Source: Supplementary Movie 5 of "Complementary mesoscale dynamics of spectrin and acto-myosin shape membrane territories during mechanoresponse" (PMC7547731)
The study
The authors image βII-spectrin, a protein of the membrane skeleton, together with actin in cultured mammalian cells, mainly mouse embryonic fibroblasts, while the cells change shape or are mechanically challenged.

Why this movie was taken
It compares βII-spectrin variants during spreading. Suspended fibroblasts are dropped onto fibronectin-coated glass and filmed live by TIRF microscopy, which shows only signal close to the glass. Green: GFP-tagged βII-spectrin; magenta: RFP-actin. The label names the variant: WT (full length) in the first frame, ΔABD (actin-binding domain deleted) in the last. Cells with ΔPE/ANKbs (lipid/ankyrin-binding region deleted) may appear in between; this is not confirmed from the two frames seen. Cells also keep their own spectrin. Left: merged view with a white box. Right, top: spectrin and actin alone, inverted (dark = more signal). Right, bottom: the boxed area enlarged as spectrin, actin and merge. Clock in seconds, probably restarting for each cell; the methods give 2-5 s per frame. Scale bar 20 µm.

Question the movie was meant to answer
Does deleting a binding region of βII-spectrin alter how the cell spreads and how its edge, spectrin and actin behave?

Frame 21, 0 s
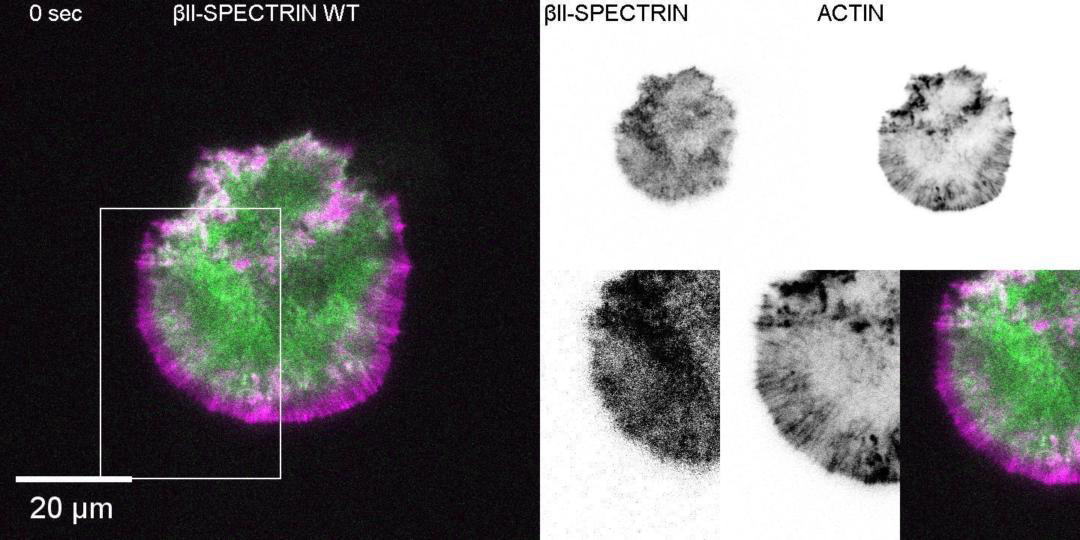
This fibroblast is settling onto fibronectin, and two cortical networks share the work. Integrins grip the coating while actin polymerises against the membrane and pushes the edge outward, with myosin II pulling on the filaments behind. βII-spectrin pairs with α-spectrin into long flexible tetramers that crosslink short actin filaments and tie to the membrane through lipids and ankyrin, a mesh generally thought to support the membrane and resist deformation. The experiment asks which of these attachments spectrin needs to take its place as the edge advances, starting with the full-length protein; the cell's own spectrin may mask some defects in the mutants.

At the clock's start the cell is already well attached, with a contact area roughly 45 µm across, so its first touch came earlier. Along the smooth, rounded side, actin forms a rim a few micrometres wide crossed by radial bundles, probably a lamellipodium with young filament bundles. Spectrin fills the actin-poor interior and thins out before the outermost rim, suggesting that polymerising actin leads and the spectrin mesh lies behind. The opposite margin is ragged, with dense actin clumps partly overlapping spectrin, perhaps ruffling or retracting membrane. One frame cannot tell whether either edge is moving, and TIRF would also dim spectrin wherever membrane lifts off the glass.

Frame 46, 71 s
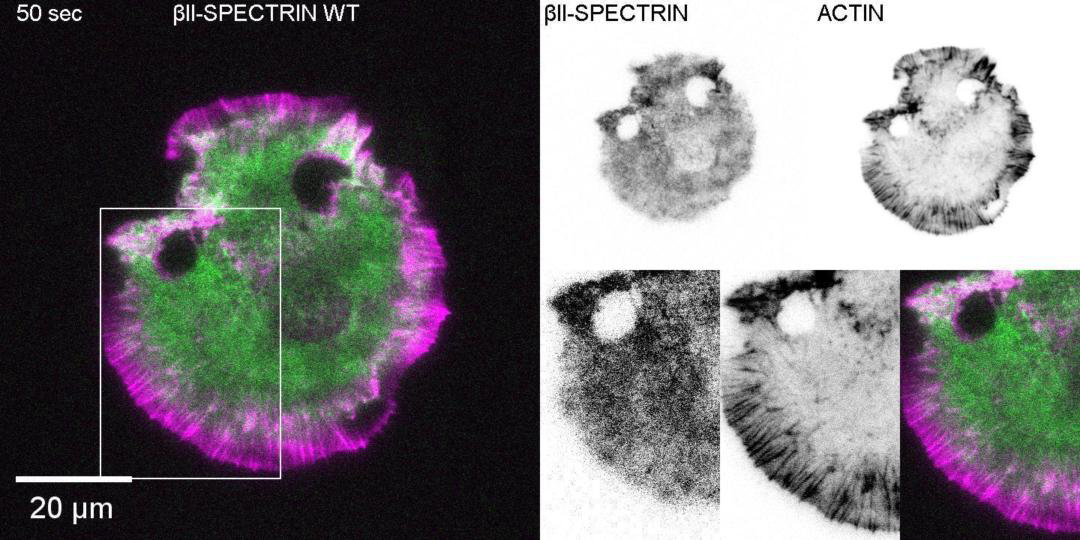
The fibroblast is spreading fast on fibronectin, with actin polymerisation driving the edge out while full-length spectrin follows. In 50 s by the movie's clock, much of the margin advances about 5-9 µm, roughly 0.1-0.2 µm/s, typical of rapid fibroblast spreading. Actin bundles in the rim become sharper and more regularly radial. Spectrin expands nearly as far yet still thins before the outermost rim, and its patches even out, so the mesh is probably redistributing or loosening as new contact area forms, though TIRF cannot separate this from membrane settling onto the glass. The ragged margin was not simply retracting: from about 24 s it unfolds into a smooth actin-rimmed fan.

Beside the remaining actin- and spectrin-rich folds, two round voids appear from about 24 s and widen to 7-8 µm. Both proteins are missing there, so membrane is probably held off the glass by trapped fluid or a large vacuole; a real opening through the cell is also possible.

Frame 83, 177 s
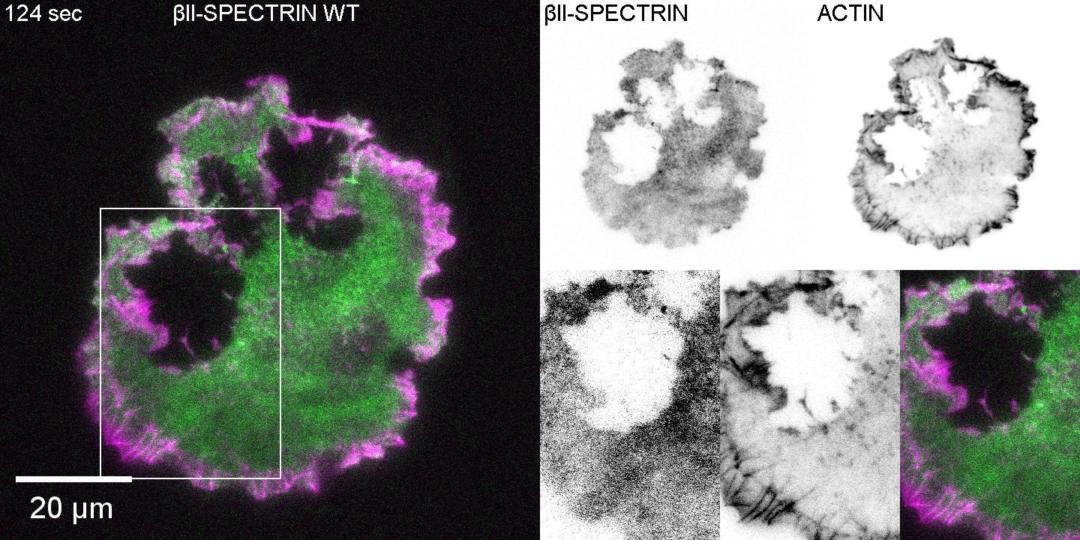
The fibroblast is leaving its fast, even spreading for slower growth with local pulling. Between 50 and 124 s on the clock, the free margin opposite the folds gains only about 4-5 µm. From about 88 s the rim breaks into scallops, notches open along one flank, and the regular radial actin bundles become fewer and tilted. In other spreading fibroblasts, rising membrane tension and myosin II contraction bring on such a switch; here that is a guess. As the actin rim in front of spectrin narrows from about 2.6 to 0.5 µm, the spectrin mesh catches up and follows the scalloped outline closely.

The voids stop widening. The one beside the folds grows smoothly to a mean width of about 17 µm, 20 µm at its longest, then halts from about 100 s as actin spikes and tongues grow inward from its wall; the second peaks near 12 µm and narrows to about 10. Smaller gaps open nearby. The tongues carry little spectrin, so actin again leads, probably re-covering the glass. Dewetting tunnels through endothelial cells also open and then reseal by actin-driven extensions (PMC5490010), but a fluid-filled gap under the cell remains possible.

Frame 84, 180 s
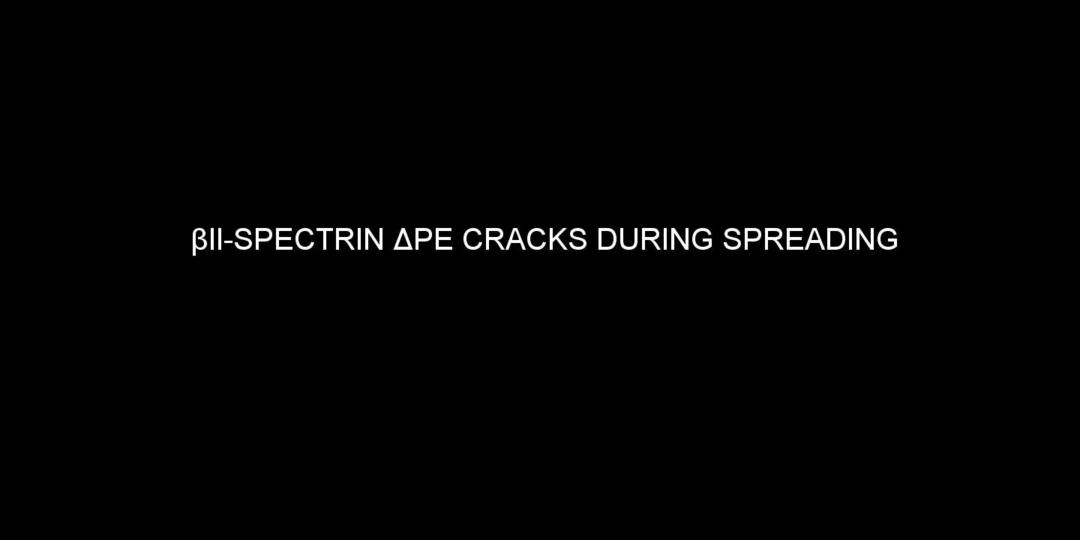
No cell is in view. The wild-type fibroblast leaves the record at 124 s on its clock, with its gaps still open and actin tongues growing into them, so we do not see whether they close. A title card now announces a second cell expressing βII-spectrin ΔPE, which confirms that this variant is in the movie.

ΔPE presumably lacks the lipid- and ankyrin-binding stretch but keeps the actin-binding domain, so this spectrin should still crosslink actin while losing part of its hold on the membrane. Its PH domain, if intact, and the cell's own spectrin could preserve some attachment.

The card says "cracks during spreading", the same words that introduced the full-length cell. The authors therefore do not present cracks as peculiar to the mutant, and the wild-type cell did open large gaps, so gaps alone would not reveal a mutant defect. The useful comparisons are where they open, whether spectrin parts before actin, and whether actin regrows into them.

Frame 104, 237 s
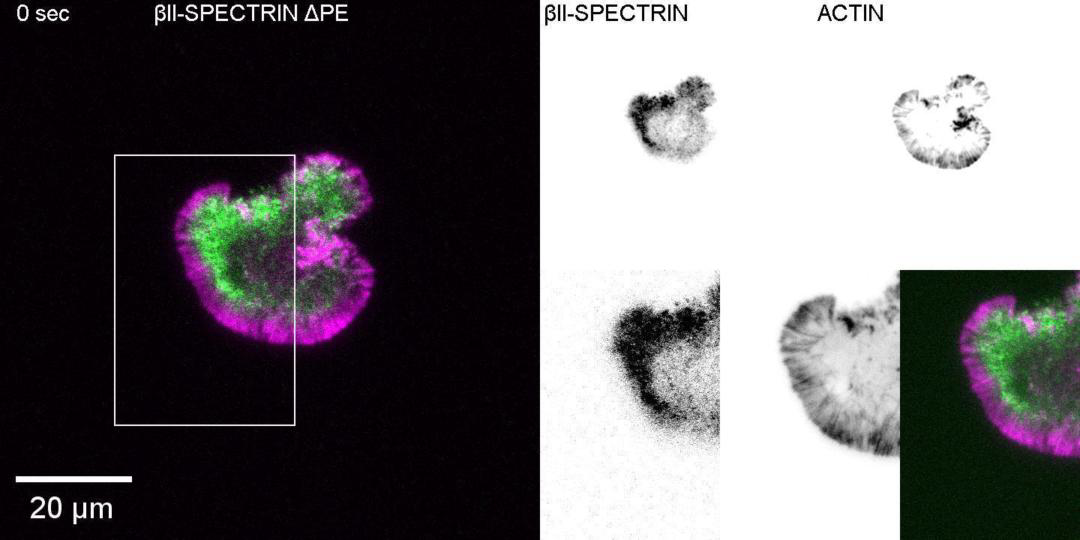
The ΔPE fibroblast is already spreading on fibronectin as its clock starts, with actin building a normal-looking front. Its contact area is about 35 µm across, smaller than the wild-type cell's at its own start. Around most of the outer arc actin forms a rim roughly 5 µm wide with radial bundles, so losing this stretch of spectrin does not prevent lamellipodium assembly here.

ΔPE spectrin still stays mostly behind the outermost rim but is unevenly spread: dense along one flank and the adjoining indented margin, patchy in a side lobe, and sparse in the centre and opposite flank. Weaker membrane anchorage might let the mesh collect this way, but uneven expansion of the contact, or a centre lifted off the glass, could look similar. The cleft between lobe and body holds dense actin with little spectrin, perhaps folded or contracting cortex.

No crack is evident yet; the spectrin-poor centre has no sharp-edged void, and one frame shows no motion.

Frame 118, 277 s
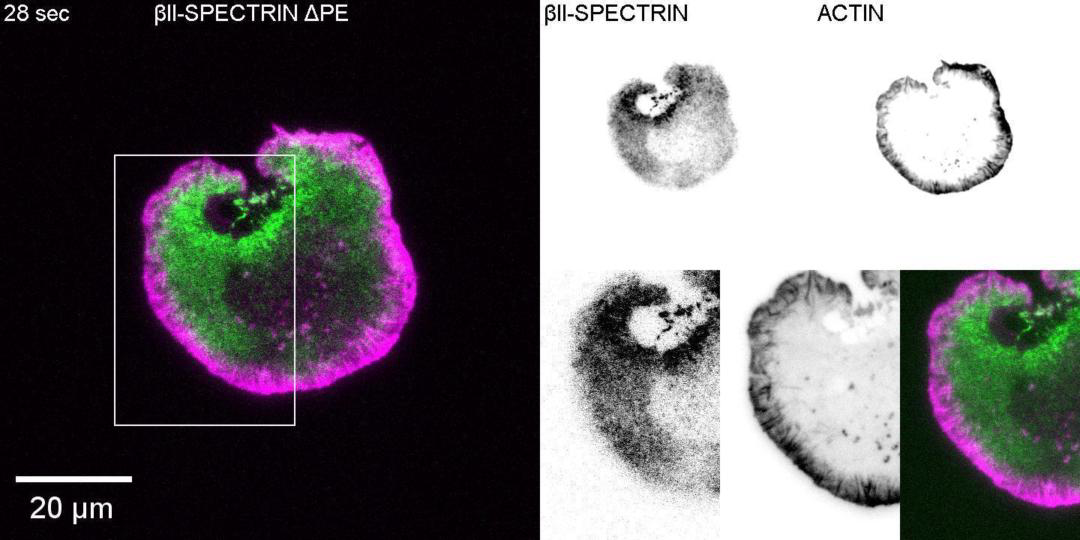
The ΔPE fibroblast spreads fast until its rear-like, indented margin starts to come apart. In 28 s actin drives most of the outer edge forward by 6-8 µm, about 0.2-0.3 µm/s, at least as fast as the wild-type cell. The side lobe joins the main body as the cleft fills and its dense actin disperses, consistent with folded cortex unfolding, and the actin rim narrows as spectrin extends behind it.

The indented margin lacks a continuous actin front and keeps the densest spectrin. Small gaps pierce that band by 24 s; by 28 s they form a rounded void about 7 µm wide beside a torn strip still crossed by spectrin fragments. Pull from the advancing sides probably stretches a cortex that has few routes to grow there, and weak membrane anchorage may let it part. The spectrin-sparse centre stays whole, so low density alone does not set the site. At 28 s spectrin has already gone from one side of the void while faint actin still spans it, so spectrin may part first; a delay of about a second between the two exposures would look the same, and membrane lifting off the glass could contribute.

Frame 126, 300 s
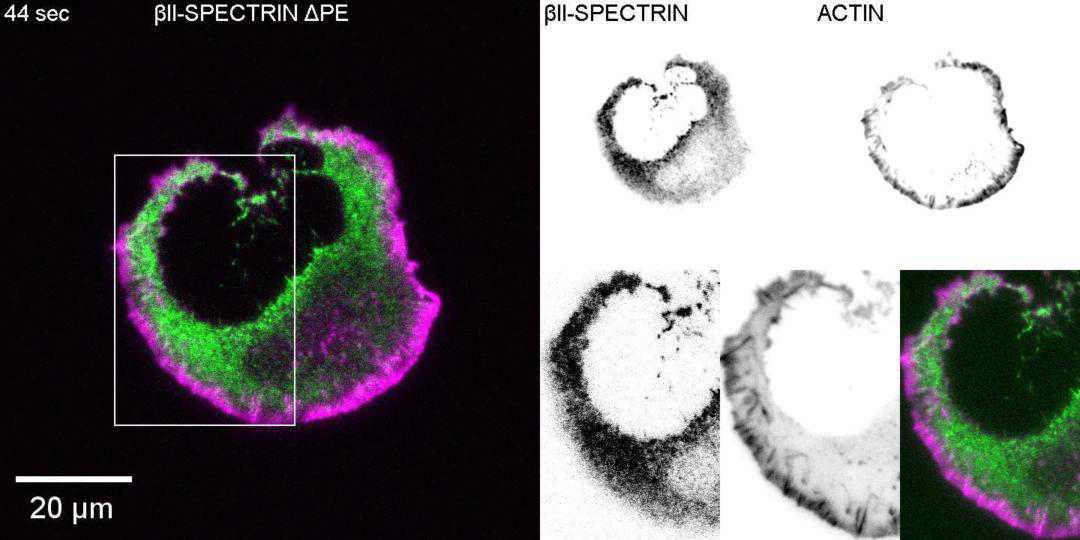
The ΔPE cell's cortex is now opening up from the indented margin while actin still pushes the outer edge forward. The void grows from about 7 to 24 µm in 16 s. Its inward wall recedes at roughly 2 µm/s at first, then 1 µm/s or less, as expected if the tear releases stored tension; along the narrow flank it halts by about 36 s. The wild-type cell's gap took far longer to reach 17-20 µm, though this compares only single cells.

Spectrin's boundary runs 1-2 µm ahead of actin's while the wall is fast, and the two coincide as it slows, as a delay of about a second between exposures would also give. The smooth wall resembles dewetting, and spectrin becomes denser in the narrowing flank, probably swept or compressed there. Spectrin-rich fragments with faint actin stay nearly fixed in the gap, perhaps remnants still stuck to the glass. A second void appears beside them by 34 s and soon joins the first. Between 42 and 44 s a third, about 11 µm long, opens at once under the lobe beside the notch, leaving a thin spectrin strand.

The outer edge keeps gaining 4-6 µm, but its radial actin bundles turn sparse and curled. Small actin tufts are clear on the flank's inner wall by 42 s, after it had stopped, so they probably did not halt it; they may be early regrowth. Lifting versus true rupture remains unresolved.

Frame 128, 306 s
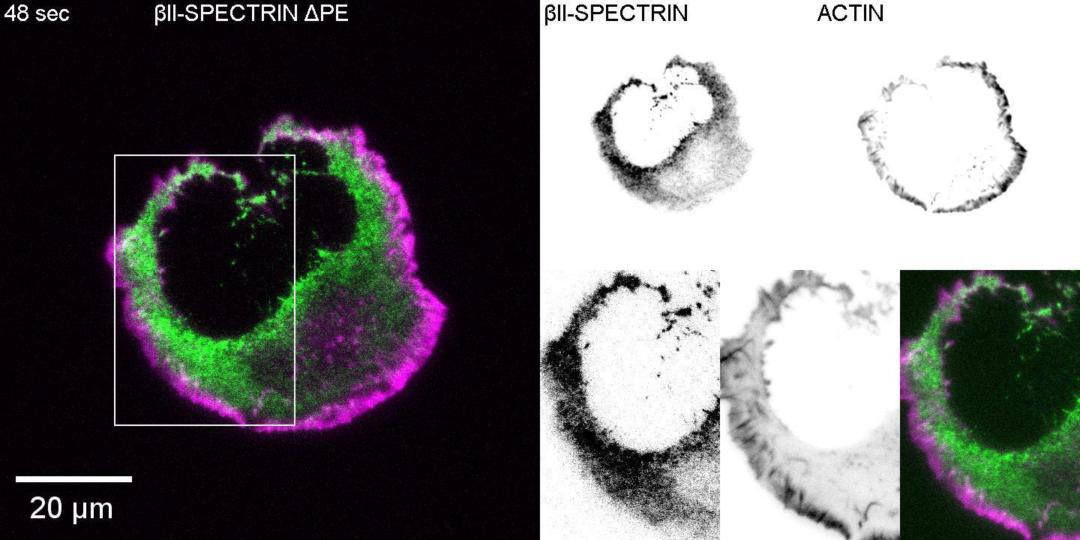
The ΔPE cell's tear keeps spreading toward the cell body, but more slowly, while its wall along the narrow flank stays still. In 4 s the main void gains about 1-2.5 µm toward the cell body, roughly 0.3-0.6 µm/s, against about 1 µm/s or more at first. Much of the stored tension has probably been released, though friction at remaining adhesions could also slow it. Between the main and second voids a spectrin-rich point recedes less and leaves fragments nearby, consistent with local attachment to the glass. The newest void, under the lobe beside the notch, barely widens further; it leaves that lobe as a thin actin- and spectrin-rich arch, separated from the second void only by a spectrin strand that persists.

Along the flank, which had already stopped, the actin tufts now form a row of short spikes. Actin therefore did not need to line the wall to halt it. The spikes could be regrowth or retraction fibres, since they do not yet extend far into the gap.

The outer edge still gains about 1 µm in places, but its actin rim becomes uneven. At 46 s the rim splits beside a radial bundle, and by 48 s a shallow notch remains with curled actin behind it, suggesting local front failure rather than another void.

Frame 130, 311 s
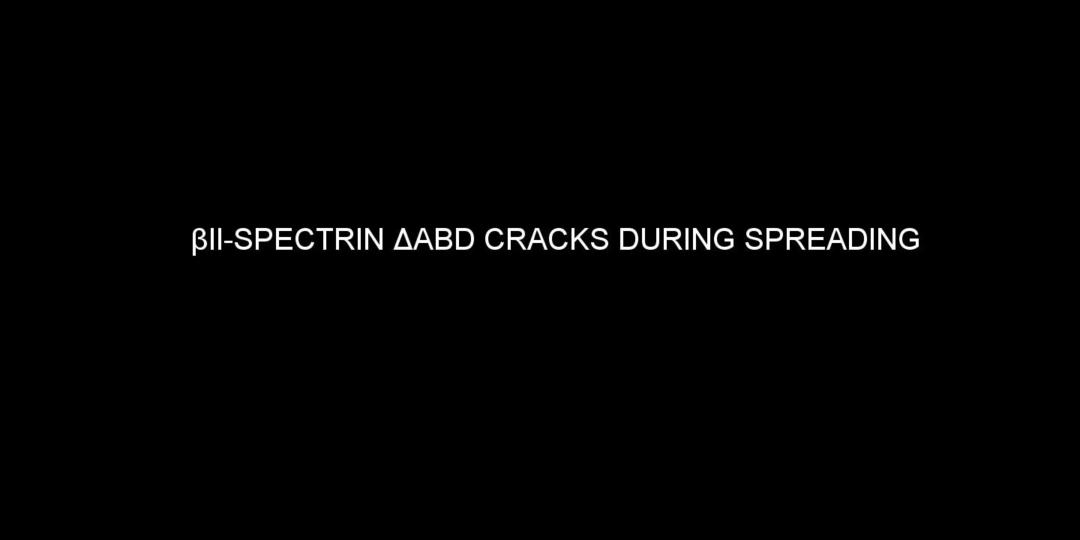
No cell is in view, so this interval adds no new behaviour. The ΔPE fibroblast's record ends at 48 s on its clock, with its voids open and part of their wall still retreating; the empty field at 50 s lacks signal in every panel at once, so it marks the end of the data rather than sudden detachment. Whether the wall spikes would have grown into the gaps, as actin tongues did in the wild-type cell, stays unknown.

The title card introduces ΔABD, the complementary lesion. This spectrin should still pair with α-spectrin and hold membrane through lipids and ankyrin, but not grip actin directly. Mixed tetramers containing the cell's own β-spectrin might bind actin at only one end, weakening crosslinking. "Cracks" is the authors' word for all three variants, full length included. If actin linkage matters, spectrin might part from actin, or gaps might open differently from the ΔPE cell, where the two networks cleared within about a second of each other.

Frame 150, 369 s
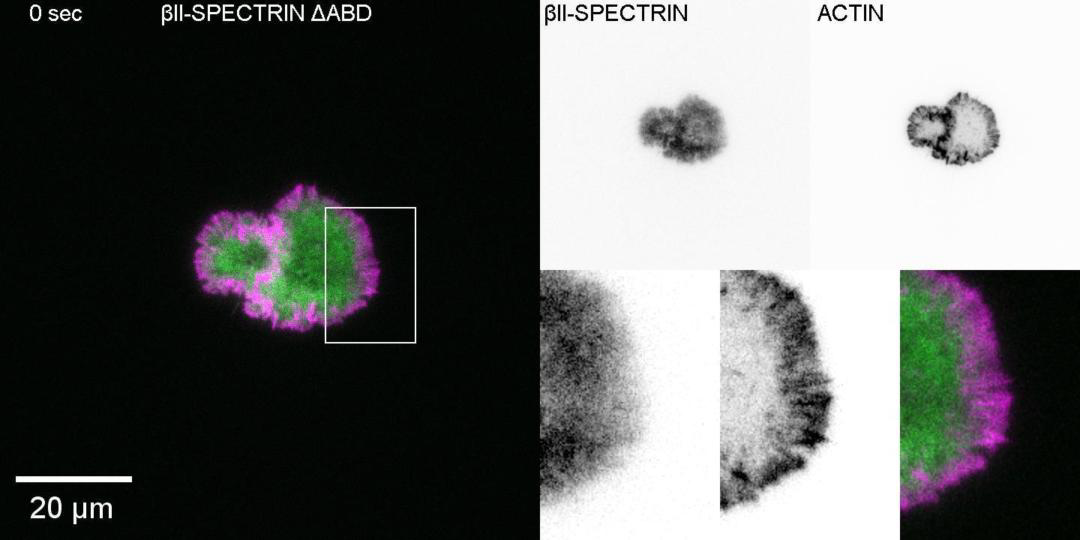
The ΔABD fibroblast starts its record at an early stage of spreading, and actin already builds a protrusive front without any help from this variant's actin-binding domain. The contact is about 32 µm long, the smallest of the three starts, and consists of a main body joined to a lobe about 14 µm wide. An actin rim some 4-5 µm deep, crossed by short radial bundles, surrounds both parts and continues through the cleft between them. The cell probably settled as two contact patches that are now merging, with folded cortex in the cleft; a neighbouring cell is less likely but possible.

ΔABD spectrin fills the interior and fades gradually through the actin rim, so direct actin binding seems unnecessary for staying behind the edge. Lipid and ankyrin binding or pairing with the cell's own spectrin could hold it there, although unanchored cytosolic protein would also dim in a thin lamellipodium. It is denser near the cleft and along the adjoining margin, but no gap is visible yet, and one frame shows no motion.

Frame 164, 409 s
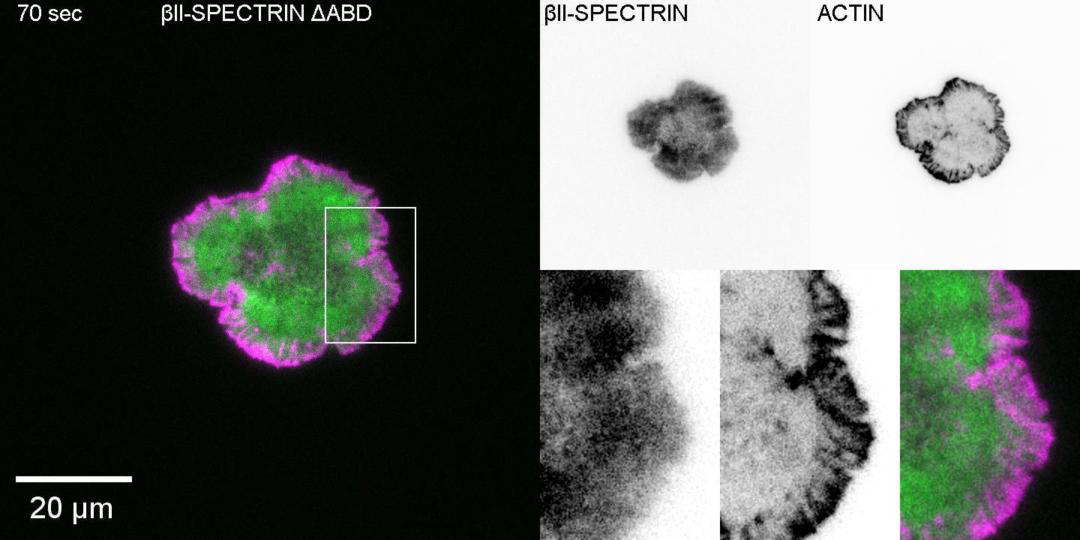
The ΔABD fibroblast spreads more slowly than the other two cells and repairs breaks in its front instead of opening voids. Over 70 s most of the edge advances about 4-6 µm, under 0.1 µm/s, though single cells at different stages cannot assign that slowness to the deletion. The cleft closes and its actin breaks into small inner clumps by 60 s, supporting two contact patches merging.

Along the boxed flank, the actin rim collapses by about 2 µm by 25 s, leaving a gap crossed by a thin spike, while the spectrin boundary behind it barely retreats. Probably protrusion failed locally without the cortex tearing. The flanking fronts then converge, narrowing the gap from about 5 to 1.5 µm by 45 s and meeting by 60 s. Dense actin marks the seam and trails inward, perhaps folded or contractile cortex, where spectrin keeps only a faint slit.

Elsewhere the rim narrows and spectrin follows, so tracking the edge does not require this variant's own actin-binding domain.

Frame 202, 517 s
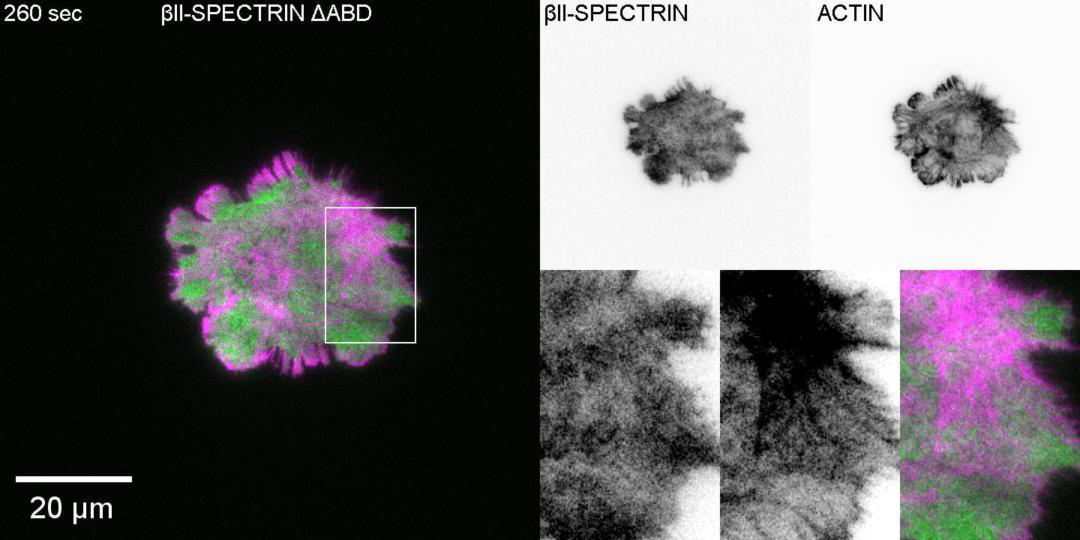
The ΔABD fibroblast finishes spreading and switches to a probably contractile state, with actin reorganising from a peripheral rim into interior cables. The remaining clefts fill by about 100 s on the clock, giving a nearly round outline, and the contact area levels off near 1,400 µm² by 140 s. Actin first gathers in inner clumps, then forms curved cables from 135 s as the rim thins. By 230 s the edge breaks into lobes and spikes. In the boxed flank a bay opens, crossed by thin actin fibres that are probably retraction fibres, and by 260 s cables converge on a dense focus about 10 µm wide behind it. Myosin II would explain this, though it is not imaged.

Spectrin does not accumulate at this focus, staying near the cell's average while actin there doubles, and is denser in actin-poor lobes. Closer contact with the glass should brighten both proteins, so actin probably concentrates without taking ΔABD spectrin along. That need not come from the deletion: in adherent fibroblasts, endogenous βII-spectrin also clusters between stress fibres without colocalising with F-actin (PMC11231315). No interior void opens; the breaks are at the margin.

